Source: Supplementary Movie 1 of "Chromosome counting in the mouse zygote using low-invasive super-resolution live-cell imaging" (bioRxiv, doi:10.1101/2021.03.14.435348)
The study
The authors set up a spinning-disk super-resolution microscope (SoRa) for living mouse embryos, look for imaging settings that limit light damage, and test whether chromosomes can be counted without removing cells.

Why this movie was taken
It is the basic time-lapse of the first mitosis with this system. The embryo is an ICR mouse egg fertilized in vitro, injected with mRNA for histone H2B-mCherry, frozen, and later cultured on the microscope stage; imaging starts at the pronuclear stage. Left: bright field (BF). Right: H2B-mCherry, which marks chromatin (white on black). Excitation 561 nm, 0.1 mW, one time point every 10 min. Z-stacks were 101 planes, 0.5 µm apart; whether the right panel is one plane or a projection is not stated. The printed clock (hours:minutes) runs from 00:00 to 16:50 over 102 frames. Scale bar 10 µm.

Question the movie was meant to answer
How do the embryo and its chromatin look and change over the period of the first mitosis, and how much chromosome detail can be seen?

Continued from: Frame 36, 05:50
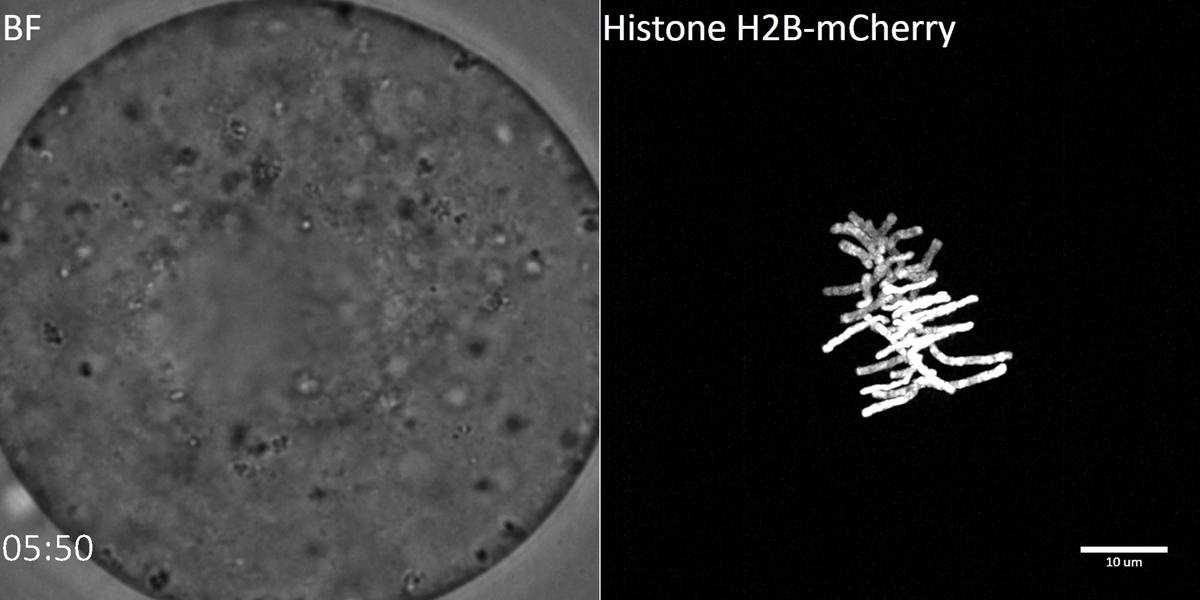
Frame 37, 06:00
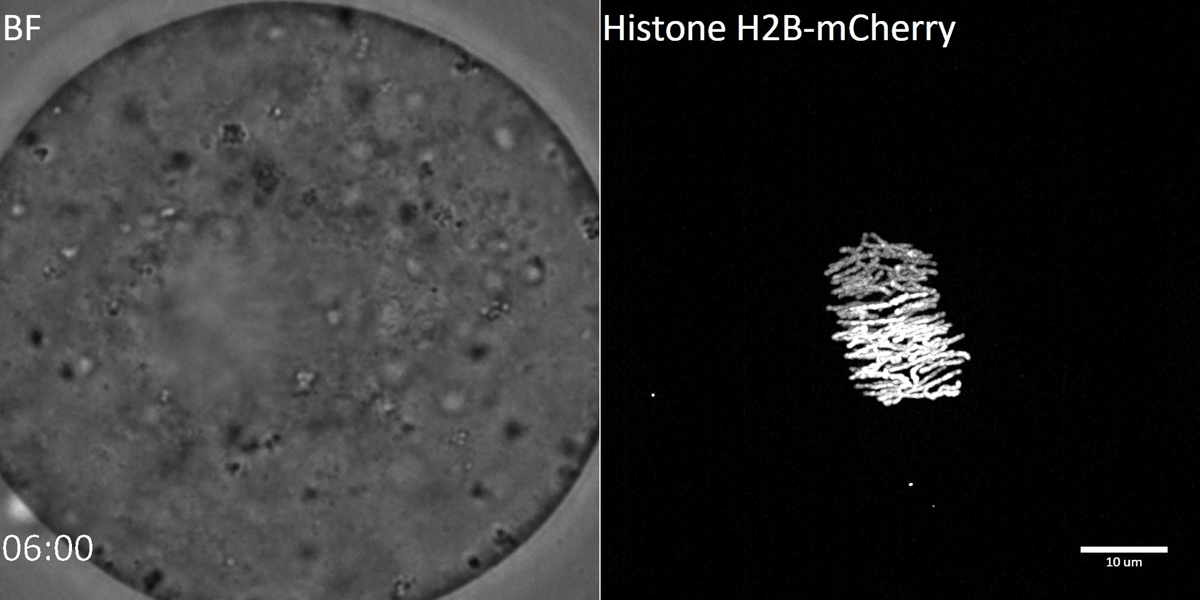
The zygote has most likely entered early anaphase, with sister chromatids separating in both parental sets at once. Thick rods about 1.1 µm wide are replaced by roughly twice as many threads about 0.6–0.7 µm wide, even in the unsaturated smaller set, so this is not just plate tightening. APC/C probably activated separase, which cut cohesin about 70 minutes after envelope breakdown.

The separating chromatids fill a block about 13–14 µm long along the spindle axis, with fairly even outer edges. Leading centromeres would probably form these edges, while trailing arms overlap in the middle; in another embryo of the same study, a minor-satellite centromere probe does mark the leading edge of a later anaphase set. The smaller set's rosette has become parallel and the long outlying tips are drawn in by about 5 µm, as expected when arms that pointed poleward reverse to trail. Those outliers were therefore probably already bi-oriented at metaphase.

One bent thread remains near the larger set's edge. Isolated specks beyond it may be chromatin fragments or noise; persistence would help decide. The genomes remain largely unmixed.

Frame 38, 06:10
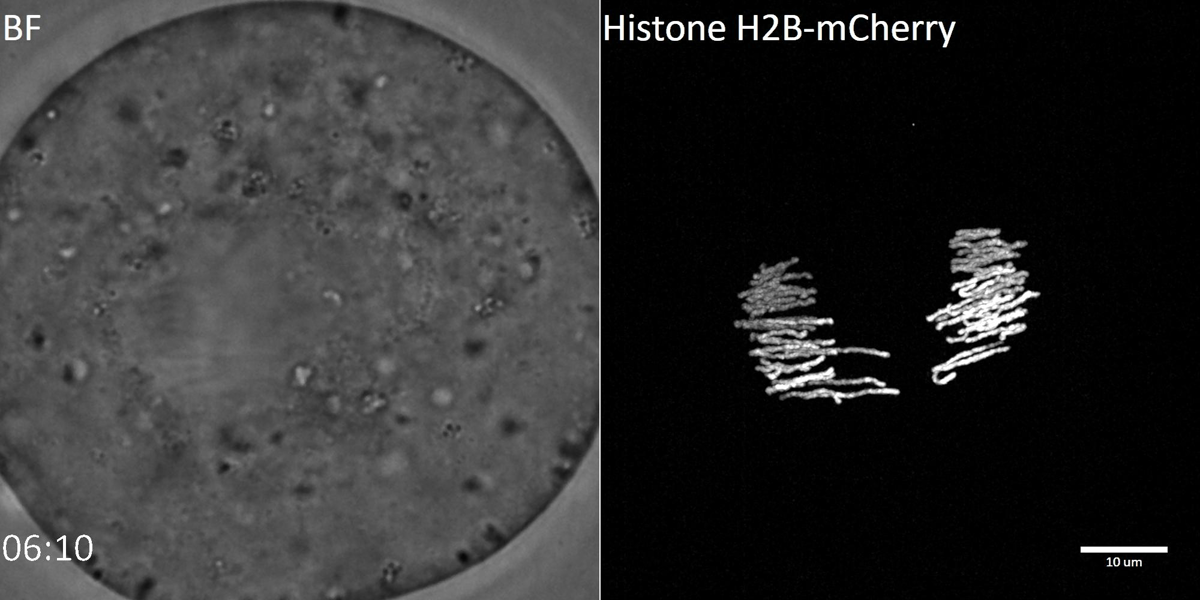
The zygote is now well into anaphase, confirming the 06:00 reading: sister chromatids have parted into two sets whose outer edges lie about 33 µm apart instead of 13. Each set thus moved roughly 10 µm, averaging 1 µm/min, probably through both kinetochore-fibre shortening and spindle elongation. No furrow is visible yet.

Each daughter set carries a dimmer and a brighter block in matching order, so both parental genomes segregate together while staying largely unmixed.

Three long arms trail from the brighter block of one set, reaching 13–16 µm from its poleward side. They appear continuous with it, so they are more likely late-clearing arms than lagging chromosomes. In the opposite set, a long arm ends in a hook, perhaps recoiled after release from its sister. Topoisomerase II probably cleared the last links; no H2B bridge spans the gap, although histone-free strands would be invisible.

The 06:00 specks are gone, making persistent chromatin fragments unlikely.

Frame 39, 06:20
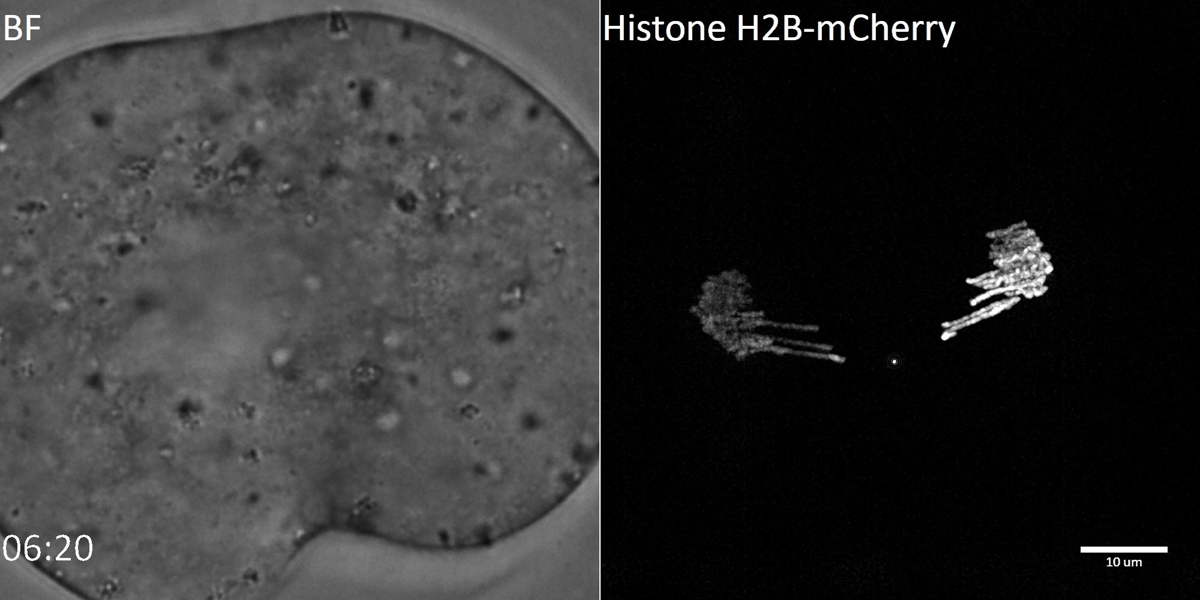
The zygote has begun cytokinesis while its chromosomes finish anaphase. A furrow at least 8 µm deep has cut into one flank, in line with the gap between the chromatid sets, while the opposite flank shows only a shallow, offset dip. Spindle midzone signals probably activate RhoA there, driving actomyosin contraction.

Chromatid separation is slowing: the outer edges part from about 35 to 41 µm, or roughly 0.3 µm/min per set. Each set also packs more tightly across the spindle, one from about 16 to 10 µm, so its chromatids are harder to resolve.

The three long arms travel with their set at nearly unchanged length, supporting attached trailing arms over lagging chromosomes. The opposite hook folds shorter. The gap between arm tips widens from about 4 to 11 µm, clearing the division plane before the furrow arrives. One bright dot lies there; its rings suggest a point-like particle, but a chromatin fragment is possible.

The dimmer set has probably moved in depth, since both its parental blocks fade together.

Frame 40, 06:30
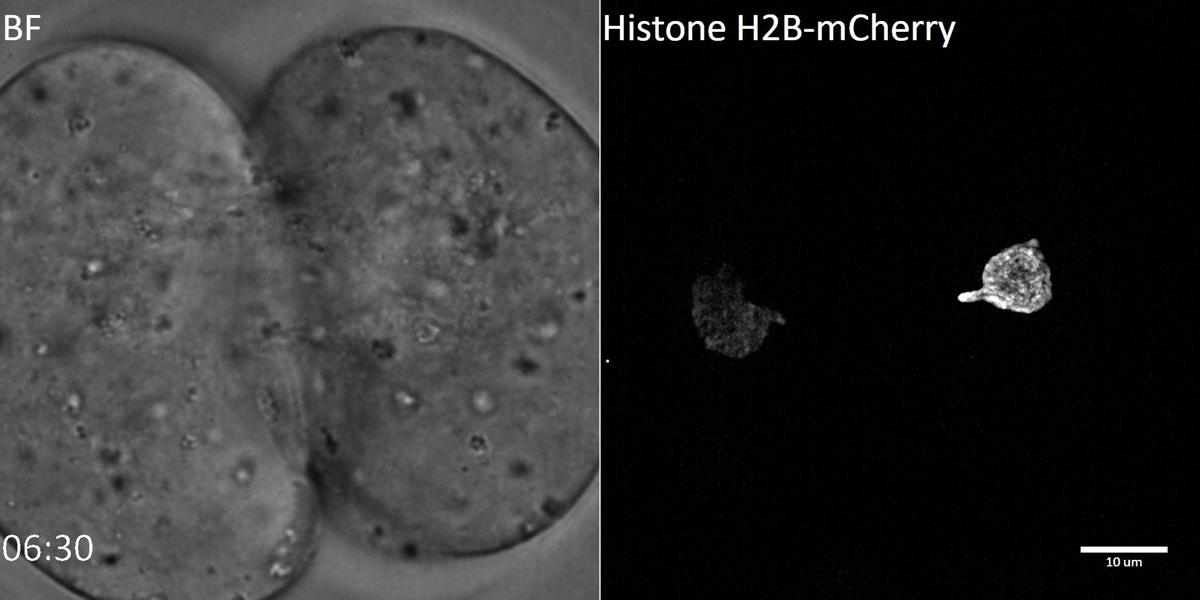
The embryo has entered telophase while the furrow divides it into two nearly rounded daughters. Clefts now bite deeply from both flanks, so the shallow side has caught up. No continuous boundary is visible across the middle, leaving a bridge or a tilted, overlapping cleavage plane possible.

The chromosome sets move no further apart over these ten minutes: the outer edges remain about 41 µm apart. Each set instead condenses into one granular mass, the brighter about 8–9 µm across, with individual chromatids no longer traceable. Falling CDK1 activity probably lets chromatids cluster and membranes and lamins reassemble, though no envelope marker confirms this. Parental blocks can no longer be told apart in the brighter mass, so one shared nucleus is probably forming, without proof that the genomes have mixed.

The long arms shrink to stubs of a few micrometres, confirming that they were attached trailing arms. The midzone dot is gone, making a persistent chromatin fragment there unlikely. The other set fades further, probably through depth.

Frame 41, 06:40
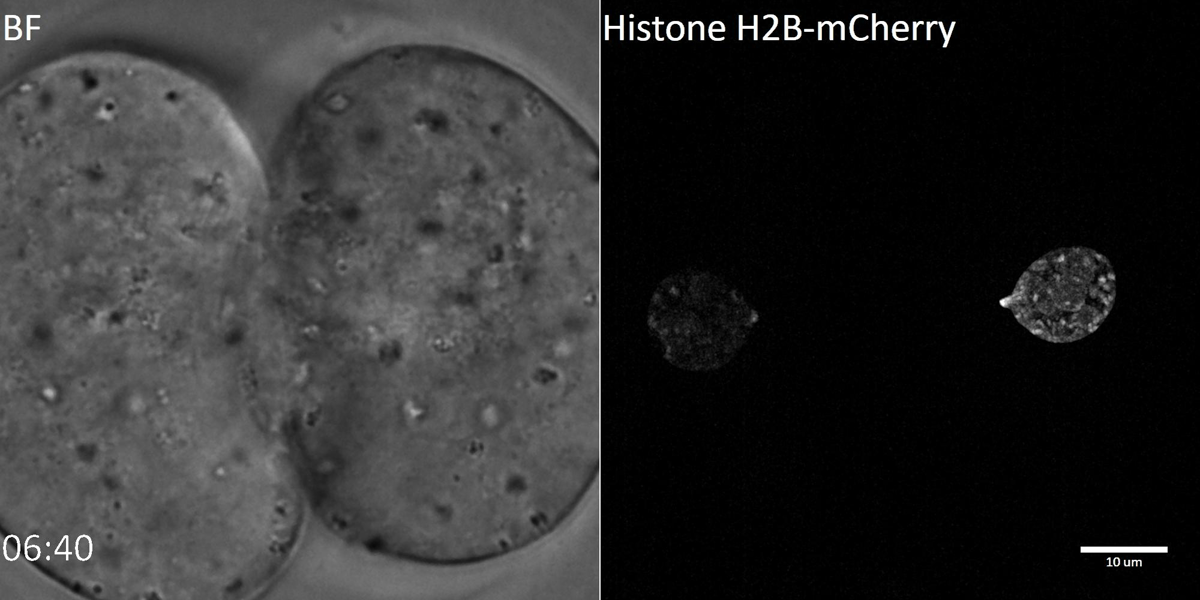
The embryo has completed nuclear reassembly far enough for both daughter nuclei to swell, passing from late telophase toward two-cell interphase. The brighter chromatin mass grows from about 8–9 to 11–12 µm across, roughly 2.5-fold in volume if near-spherical, with a smooth outline. Its H2B-mCherry dims and loosens into fine texture with compact foci, many near the rim, and chromatin-poor gaps. Sealed envelopes probably drive this by importing protein while condensin unloads. The foci may be heterochromatin or still-condensed segments; faint rounded zones inside could be forming nucleolus precursor bodies, but none is convincing in bright field.

The trailing-arm stubs persist as short beaks facing each other across the division plane. The brighter one stays compact, so this chromatin is probably the last to be absorbed.

Separation resumes: nuclear centres part from about 33 to 42 µm, beyond what swelling explains. Residual spindle elongation or nuclear centring could move them. The clefts remain deep, but bright field still cannot confirm abscission.

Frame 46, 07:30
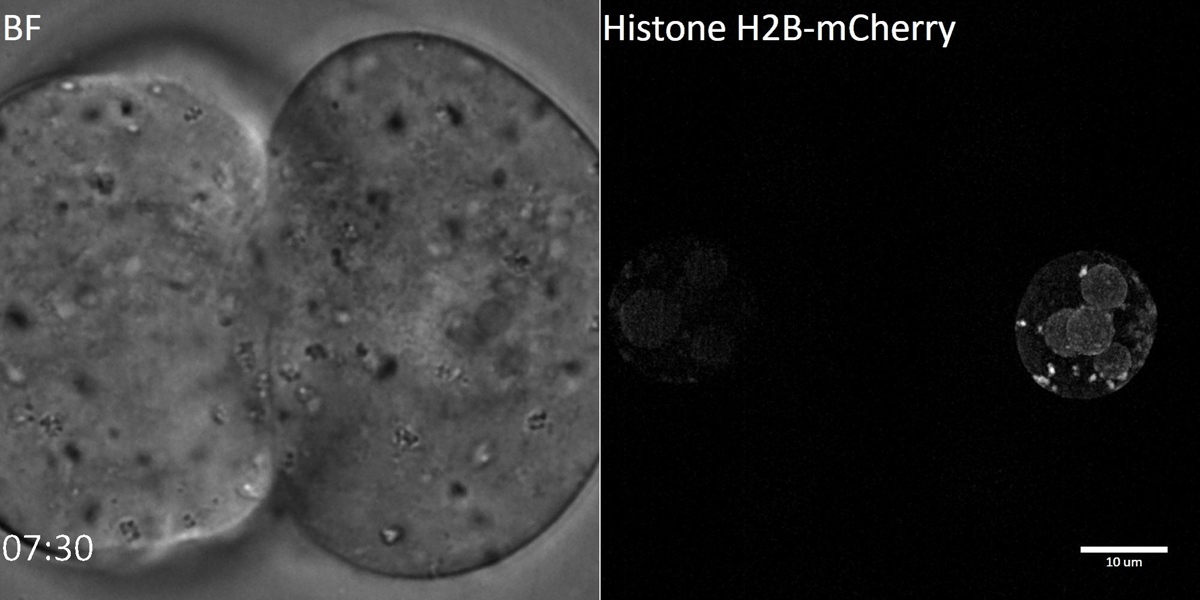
Both daughters have entered two-cell interphase, and their nuclei are rapidly rebuilding nucleolus precursor bodies. By 06:50 the trailing-arm beaks are absorbed, both nuclei are round, and several spheres appear in each; bright field shows matching bodies in the brighter nucleus from 07:00. Reimported protein probably condenses there. Most spheres then grow slowly, roughly 4.5 to 5.5 µm in the brighter nucleus, without clear fusion. In the other nucleus, a small sphere overlapping the largest at 06:50 is no longer distinct at 07:00, while the largest widens from about 5.5 to 6.5–7 µm, so those two may have fused. H2B-mCherry fills the spheres' outlines, which could be chromatin shells seen in projection or histone held inside.

The brighter nucleus widens from about 13 µm at 06:50 to 16–17 µm, doubling in volume and suggesting active import. Its chromatin disperses, but compact foci persist at the rim and beside the spheres, favouring heterochromatin over leftover condensed arms.

Nuclear separation peaks near 50 µm at 07:00–07:10 and has eased to about 48 µm by 07:30. A clearer line between the flattened blastomeres makes complete cleavage likely, though abscission remains unproven. The other nucleus keeps enlarging as it fades, so depth or bleaching, not chromatin loss, probably explains its dimming.

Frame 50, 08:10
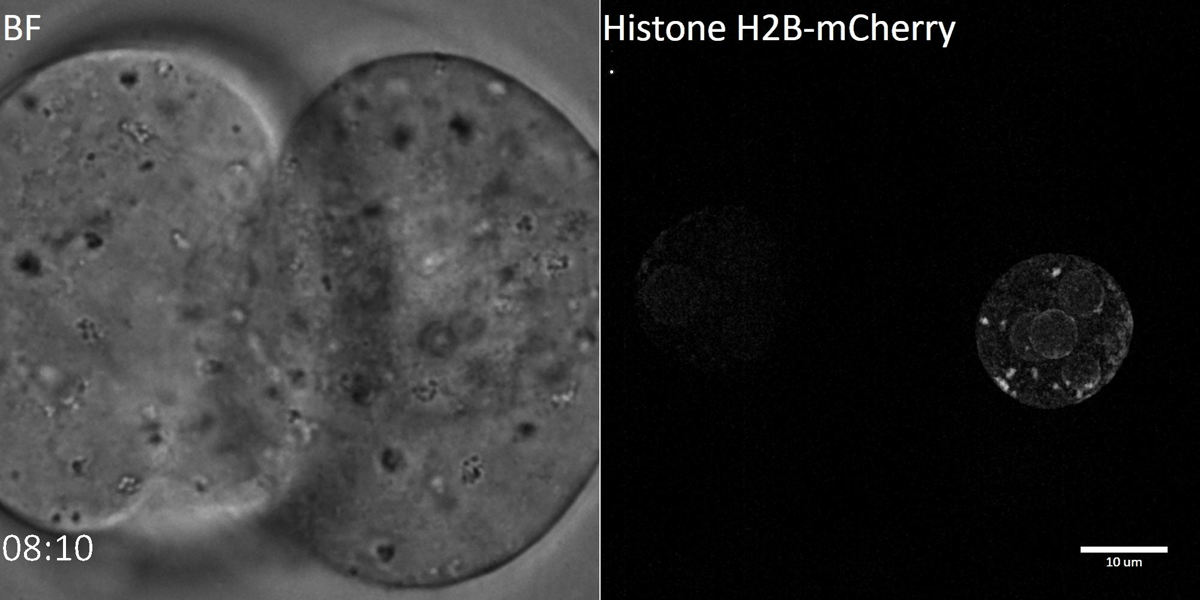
Both daughters remain in early interphase, where their nuclei keep growing and histone is redistributing around the nucleolus precursor bodies. In the brighter nucleus these bodies first look filled with H2B-mCherry, but by 08:10 their interiors have faded toward nucleoplasm level and the central one is outlined by a thin shell. One isolated body falls from about 2.3 to 1.5 times the nucleoplasm signal while the nucleoplasm itself holds steady, and the other nucleus shows the same trend, so bleaching alone does not explain it. Histone held inside has probably dispersed, leaving surface chromatin, though thinning shells seen in projection could look similar. The bodies barely grow and show no clear fusion, while compact foci keep their relative positions, supporting stable heterochromatin.

The brighter nucleus widens to about 18 µm, roughly a third more volume, so import probably continues more slowly.

The nuclear centres continue to approach, from about 48 to 40 µm. The brighter nucleus moves inward while its cell outline barely shifts, suggesting nuclear repositioning; however, the border between blastomeres blurs, so tilt in depth may contribute.

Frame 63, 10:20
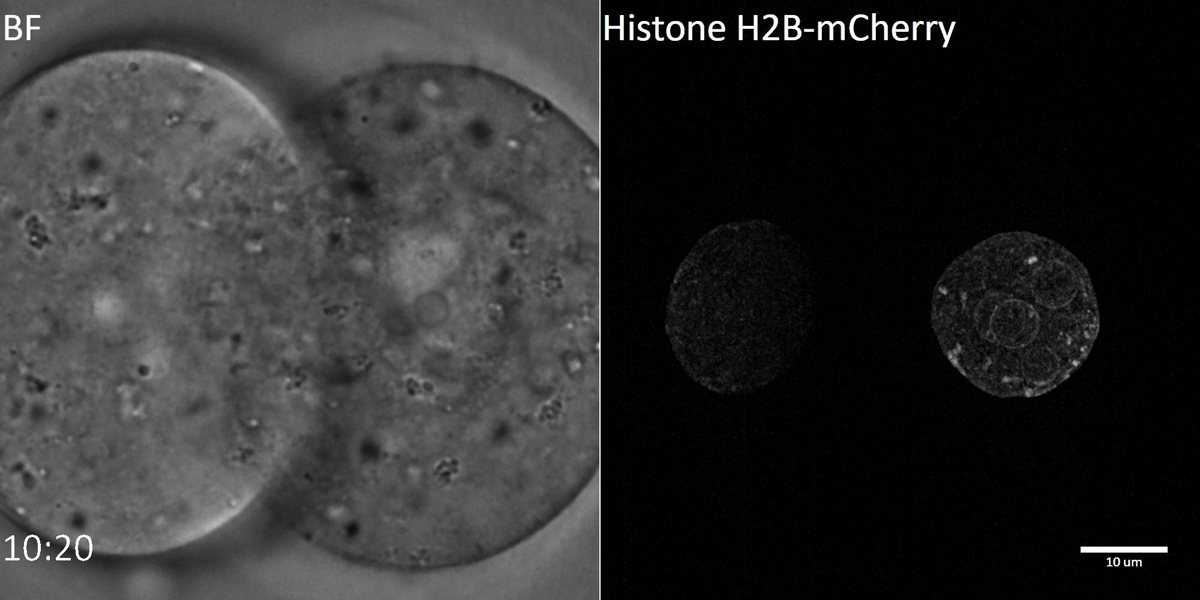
The embryo remains in two-cell interphase, with its nuclei now settling after their fast post-mitotic growth. The brighter nucleus widens from about 18 to 19–19.5 µm, mostly by 08:50, so net import has probably slowed towards balance. In other mouse embryos G1 is short at this stage, so DNA replication could be under way, but H2B-mCherry cannot show it.

Chromatin stays attached to stable landmarks. The nucleolus precursor bodies remain about 5.5 µm wide with thin shells and dim interiors, while compact foci keep their places at the rim, as expected for tethered heterochromatin. The complete H2B-mCherry dropout at 08:20 and 08:30 is an acquisition failure, since bright field continues and the same pattern returns at 08:40.

The nuclear centres close from about 40 to 33 µm by 08:50, then hold near there. The blastomeres also overlap more in projection, so tilting of the pair now looks a stronger contributor alongside nuclear centring. The dim nucleus appears elongated and nearly doubles its signal with a crisper edge, favouring depth over permanent bleaching or chromatin loss.

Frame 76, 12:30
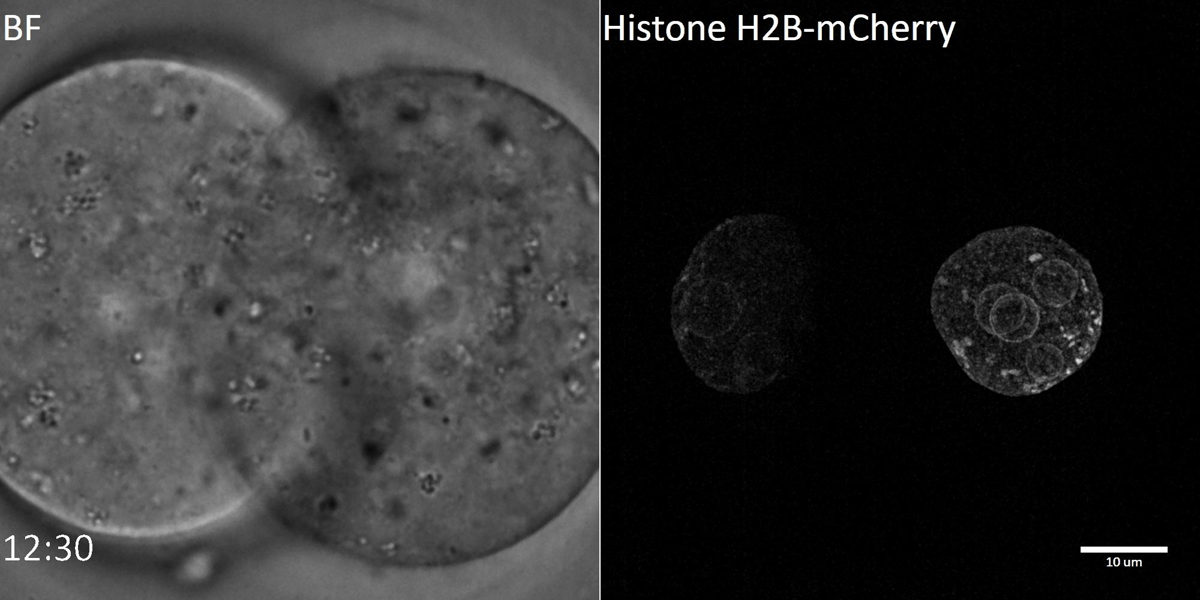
The embryo remains in two-cell interphase, with no condensed threads in either nucleus. The brighter nucleus holds at about 19.5–20 µm and the nuclear centres stay near 32–33 µm apart, consistent with import near balance. Replication, G2 and genome activation, known from other two-cell mouse embryos, could proceed without obvious change in H2B-mCherry.

Mean H2B-mCherry in the brighter nucleus nevertheless rises by about a third at constant size, against only about a tenth in the dim one. Newly made reporter loading onto chromatin faster than it bleaches could do this, but so could a change in focus or depth.

Chromatin now outlines the nucleolus precursor bodies more clearly, especially from 11:50, and two shells emerge in the dim nucleus from about 11:20. More satellite chromatin may be gathering there, but because rim foci also sharpen, better focus or more H2B-mCherry could explain it. The bodies stay about 4.5–5.7 µm wide. The central two overlap with both outlines complete, suggesting spheres stacked in depth rather than fusion, and favouring a projection over one plane.

The dim nucleus still fades on its side facing the partner, where the blastomeres increasingly overlap in bright field, so scattering through the neighbouring cell may contribute to its dimness.

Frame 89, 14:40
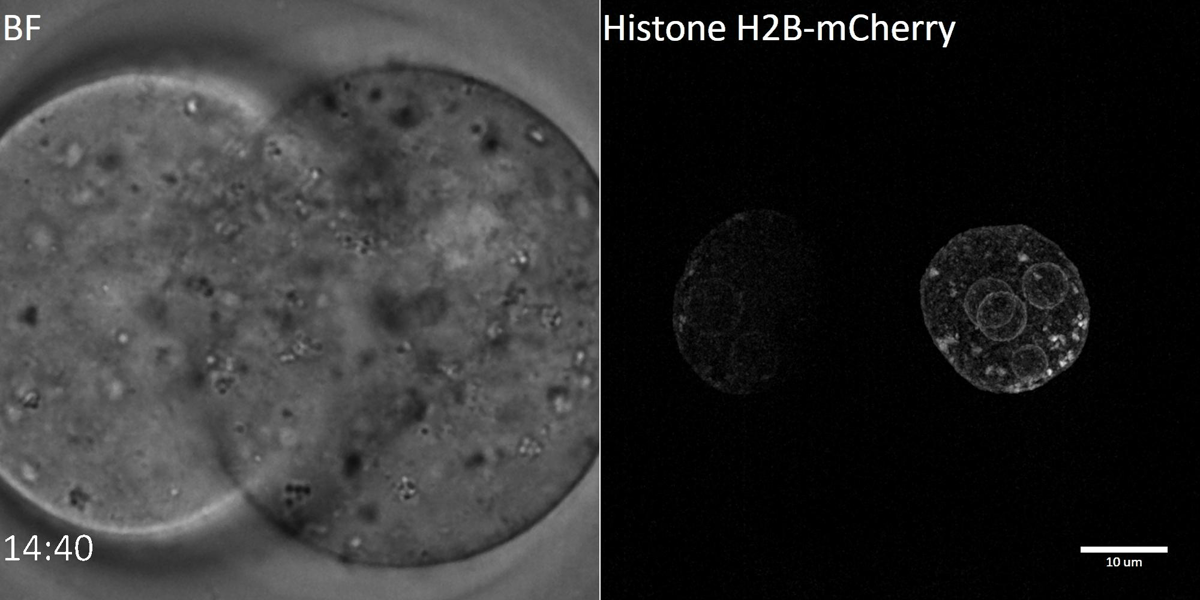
The embryo stays in two-cell interphase and changes little. The brighter nucleus holds at about 19.5–20 µm, with dispersed chromatin and no condensed threads. About eight hours after division, other mouse two-cell embryos would be in late S phase or G2. A long G2 is typical here, so the lack of mitotic entry does not by itself suggest arrest or light damage.

Nuclear architecture is stable but not rigid. Rim foci keep their neighbours, fitting tethered heterochromatin, while the outline shifts between slightly angular shapes, perhaps under cytoskeletal forces. The nucleolus precursor bodies stay about 4–6 µm wide. The central pair overlaps almost completely around 12:50, then becomes more offset with both outlines intact, arguing against fusion.

Bright field loses crisp body outlines from 13:40 while H2B-mCherry still shows the shells, suggesting defocus, not disassembly. The blastomeres overlap further and the nuclear centres come perhaps 1–2 µm closer, consistent with slow tilting of the pair.

